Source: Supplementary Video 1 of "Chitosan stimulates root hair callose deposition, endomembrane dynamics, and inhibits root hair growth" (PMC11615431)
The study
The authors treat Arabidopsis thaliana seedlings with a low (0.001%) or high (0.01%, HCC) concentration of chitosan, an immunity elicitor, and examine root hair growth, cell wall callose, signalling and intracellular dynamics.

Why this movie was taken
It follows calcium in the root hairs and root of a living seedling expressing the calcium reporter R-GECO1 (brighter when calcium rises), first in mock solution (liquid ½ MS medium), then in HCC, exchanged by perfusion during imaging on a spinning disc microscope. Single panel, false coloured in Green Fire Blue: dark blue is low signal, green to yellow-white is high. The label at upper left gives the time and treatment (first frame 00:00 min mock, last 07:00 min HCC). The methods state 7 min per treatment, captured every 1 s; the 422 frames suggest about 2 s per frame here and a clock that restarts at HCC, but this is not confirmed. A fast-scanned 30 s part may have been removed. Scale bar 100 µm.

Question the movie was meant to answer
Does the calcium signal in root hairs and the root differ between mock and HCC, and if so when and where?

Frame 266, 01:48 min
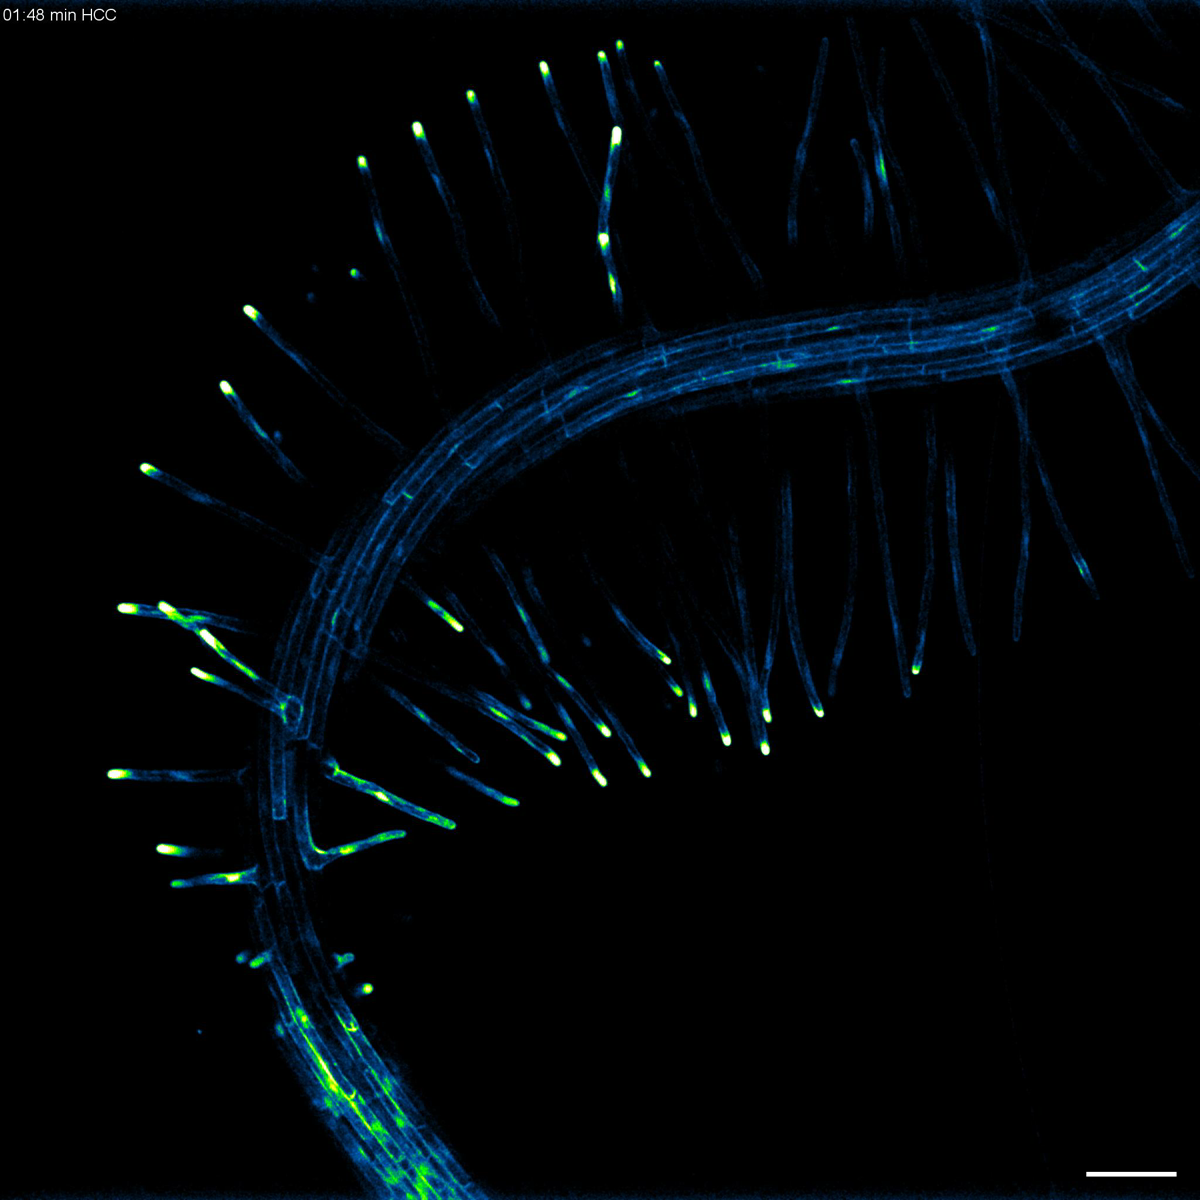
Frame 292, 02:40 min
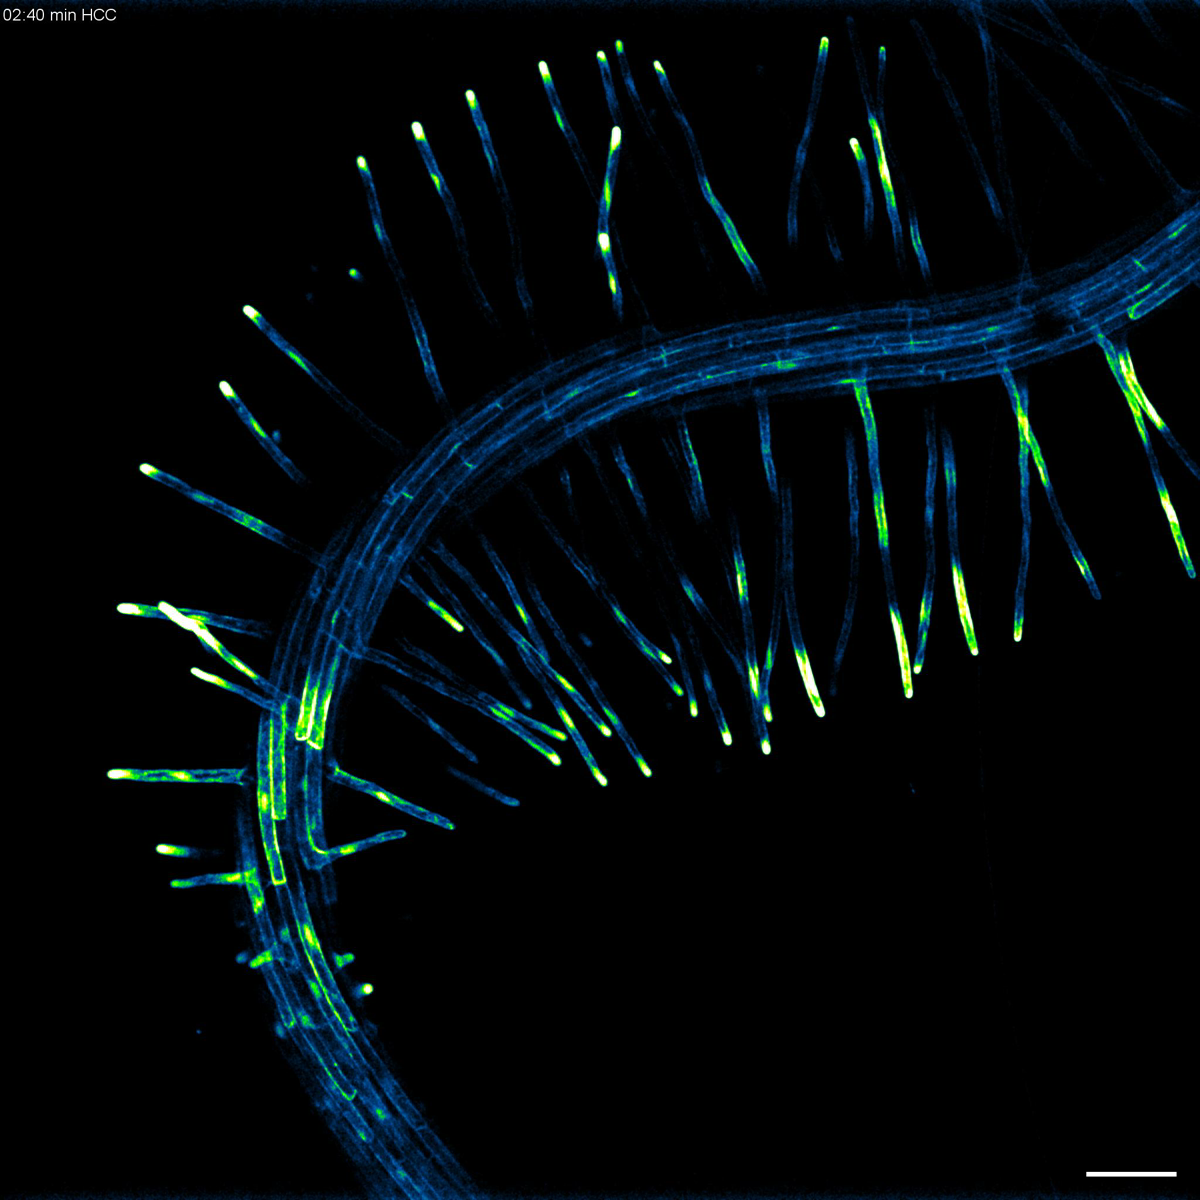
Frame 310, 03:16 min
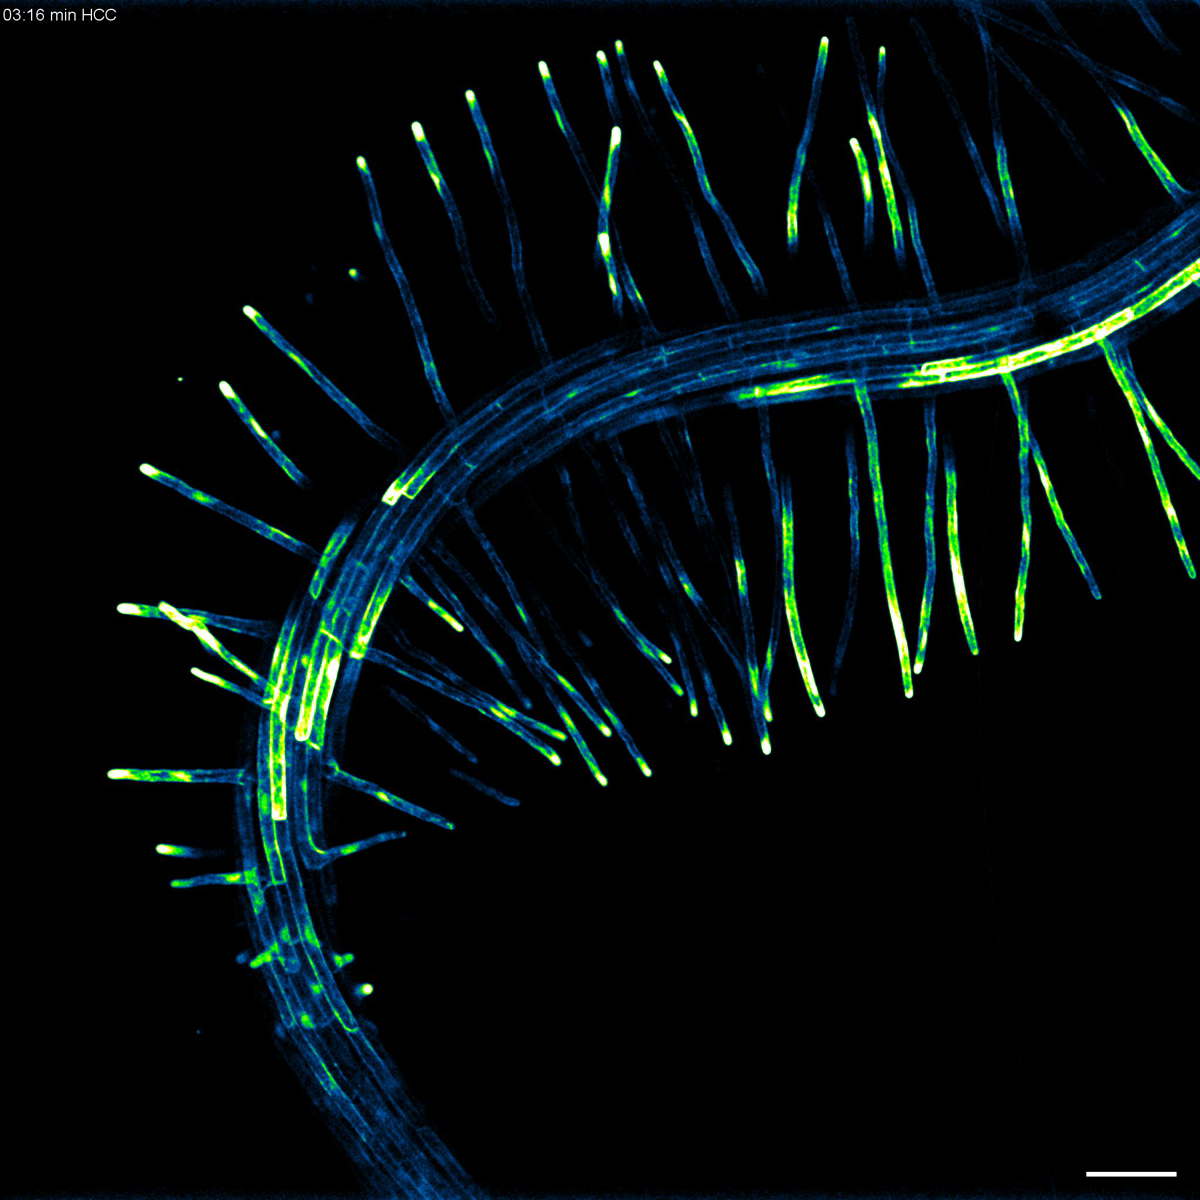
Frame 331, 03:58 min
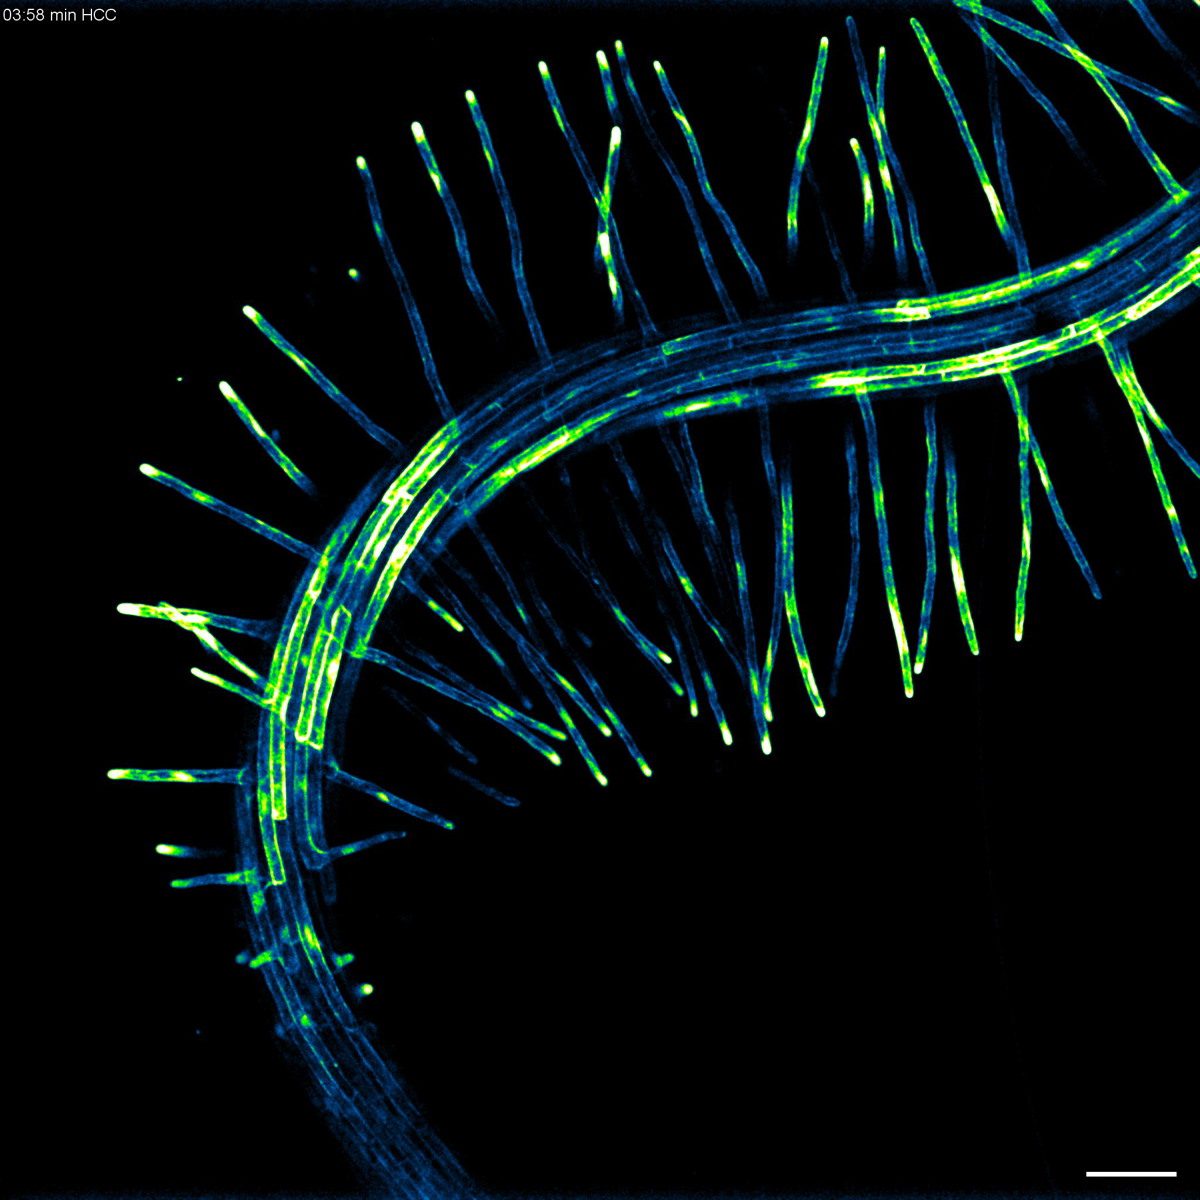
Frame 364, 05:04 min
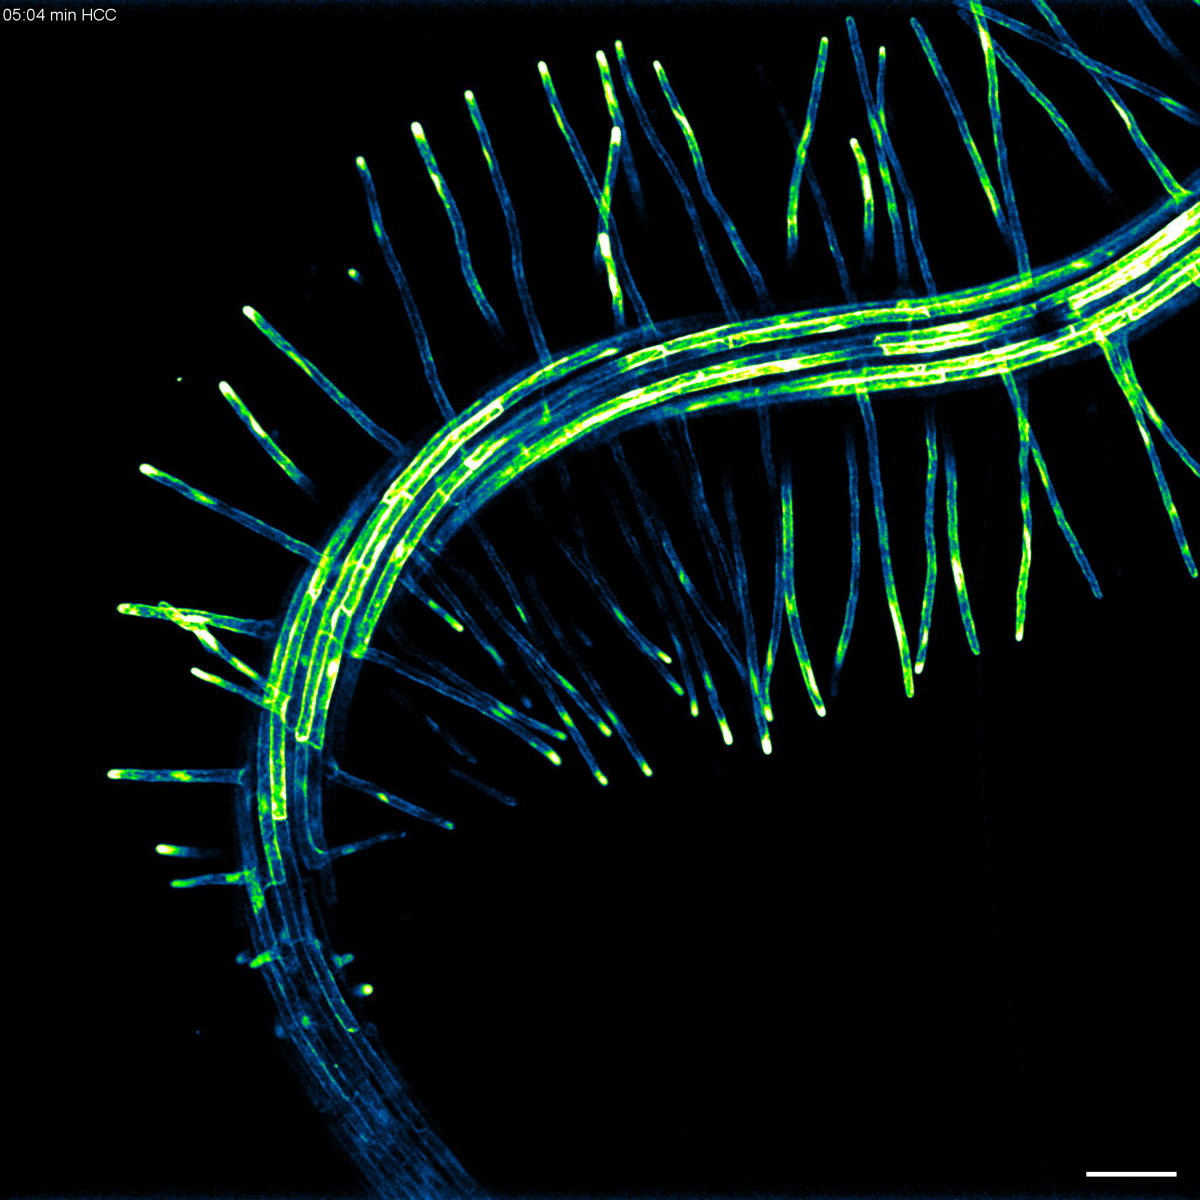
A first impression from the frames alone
Root cells repeatedly start at their rootward ends, where Arabidopsis hairs usually emerge. Many recruited cells light first at the rootward end wall and then fill shootward. In Arabidopsis, hairs emerge near the rootward end of hair-forming cells, so this polarity may mean that calcium enters the cell body from the hair base. One mature cell does fire at the base of its already bright hair and fills both ways. The alternatives are entry from the rootward neighbour through the end wall, or channels or receptors concentrated at that end. These predict different patterns in hair and non-hair cells.

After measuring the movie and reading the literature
Some root cells light first at tipward end
In one chitosan-treated root, seven of sixteen closely examined cells raised calcium first at their root-tip end while the next cell towards the tip was still dark, and in four of the seven no hair in view had lit first, so entry from the hair base cannot explain every case and the cause is untested.

What cannot be tested comes first. There is one root, one focal plane, no hair-cell marker and no second movie, so cause is open and cell type is judged by eye.

When high chitosan reaches the root, calcium rises in hairs and then cell by cell. The first reader saw cells start at their rootward ends and suggested entry from the hair base, which in Arabidopsis lies towards that end.

The start is real in particular cells but is not a rule. At 36 end walls chosen on anatomy, the shootward cell fills away from its rootward wall at 15, towards it at 12 and is flat at 9. The young zone is biased (7 to 1) and the older zone is not (8 to 11). Among 16 cells picked because they looked sharp, 7 (C, G, H, K, I, R, S) start within 16 micrometres of the rootward wall at three thresholds and also lead the rootward neighbour by at least 5 frames. That neighbour is later in 13 of the 16, which speaks against relay through the end wall. Beside G and H, the tipward neighbours light afterwards from the shared end, so the signal there runs backwards.

Does the hair base explain it? In 3 of 4 cells with an assignable hair, the hair lights first. One shows a continuous wave from hair tip through the base into the body. One mature cell starts inside the wall, near its hair base, and fills both ways. The authors already state the hair-to-body route. But cell F lights along its body while the lower part of its hair is still dim, and for G, H, I and S no hair in view lit first. For C, K and R the hair timing is ambiguous. Hidden hairs remain possible.

Could hair cells trigger these cells sideways? A lateral neighbour clearly leads for B, D, J and N, but for none of the 7 strict cells. Four of those fire within 3 frames of a neighbour, and C, G and S fire before all measured ones. C touches a hair cell at a corner just as that cell's front arrives. G and S have no trigger in view. A deeper cell, a hidden hair or a responsive rootward pole would all fit, and the movie cannot choose.

The paper's text and Figure 4 do not describe start sites within cells; Figure S4A was not available. The nearest other work, a calcium signal spreading from an auxin-injected hair across the root, is at coarser scale. What is left is a modest extension: in some cells calcium starts at the tipward end without an earlier hair or rootward neighbour in view.

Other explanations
(a) Own hair base explains all rootward starts: for, T, Q, E; against, F (body before hair), and G, H, I, S, where hairs in view light later. C, K, R ambiguous and hidden hairs possible. About 10%.
(b) Relay through the end wall from the rootward file neighbour: against, that neighbour is later in 13 of 16 named cells; for, 6 of 36 anatomical walls are relay-consistent shootward at the 40% threshold (5 rootward). About 5% as the general cause.
(c) Channels, receptors or wall access concentrated at the rootward pole: fits G and S (2 cells with no earlier neighbour and no earlier hair in view); against, the older zone has no net bias (8 vs 11), and G's and H's neighbours start at their shootward end. About 20%.
(d) Chance plus regional order: selection of sharp-looking cells and zone-wide recruitment give an apparent polarity. For, 15 vs 12 overall; against, 7 vs 1 in the young zone. About 15%.
(e) Focus, display or flow artefact: drift at most 0.2 px, same sense at three thresholds; bright baseline end walls may exaggerate the look. About 5%.

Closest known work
Nearest: PMC11615431 (source, opened): same movie, reports tip to hair to trichoblast to other root cells. Left as new: the end of the cell where calcium starts in 7 of 16 examined cells, ahead of the rootward neighbour, and one haired cell (F) whose body lights before its hair.
PMC5862985 (opened at passages): auxin injected into one hair; signal in that hair, in symplastically connected cells and across the root. Same hair-to-root direction, different stimulus; no end-of-cell start in the passages read.
PMC10286661, PMC6943698 (opened at passages): ATP gives apical then sub-apical responses and a wave; tissue scale.
PMC3797704 (opened at passages): spread from root cap inward under glutamate or ATP.
PMC7503278 (opened at passages): trichoblast-specific traces, no subcellular starts.
PMC4688357 (review, opened at passages): hairs form at the more basal part of the trichoblast; no calcium start test seen in the passages read.

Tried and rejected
Pixel gradients along the root favour shootward fill at x 280-600 (0.57 vs 0.13) but hardly at 1250-1590 (0.28 vs 0.25); rejected as proof, pixels are not independent. Walls found from onset jumps (28 shootward-leading, 20 rootward-leading) include hair bases and file edges; replaced by anatomical walls. My earlier statement that F fires from its hair was wrong. My earlier account of sideways triggering by hair cells is weakened: clear only in B, D, J and N, and in none of the 7 strict cells. M fills rootward, a counterexample.
Tests the claim needs and that cannot be run here: hair-cell marker, z-stack, hairless mutants, removal of single hairs, blocked channels or plasmodesmata, other roots. One of the ten planned literature searches was refused.

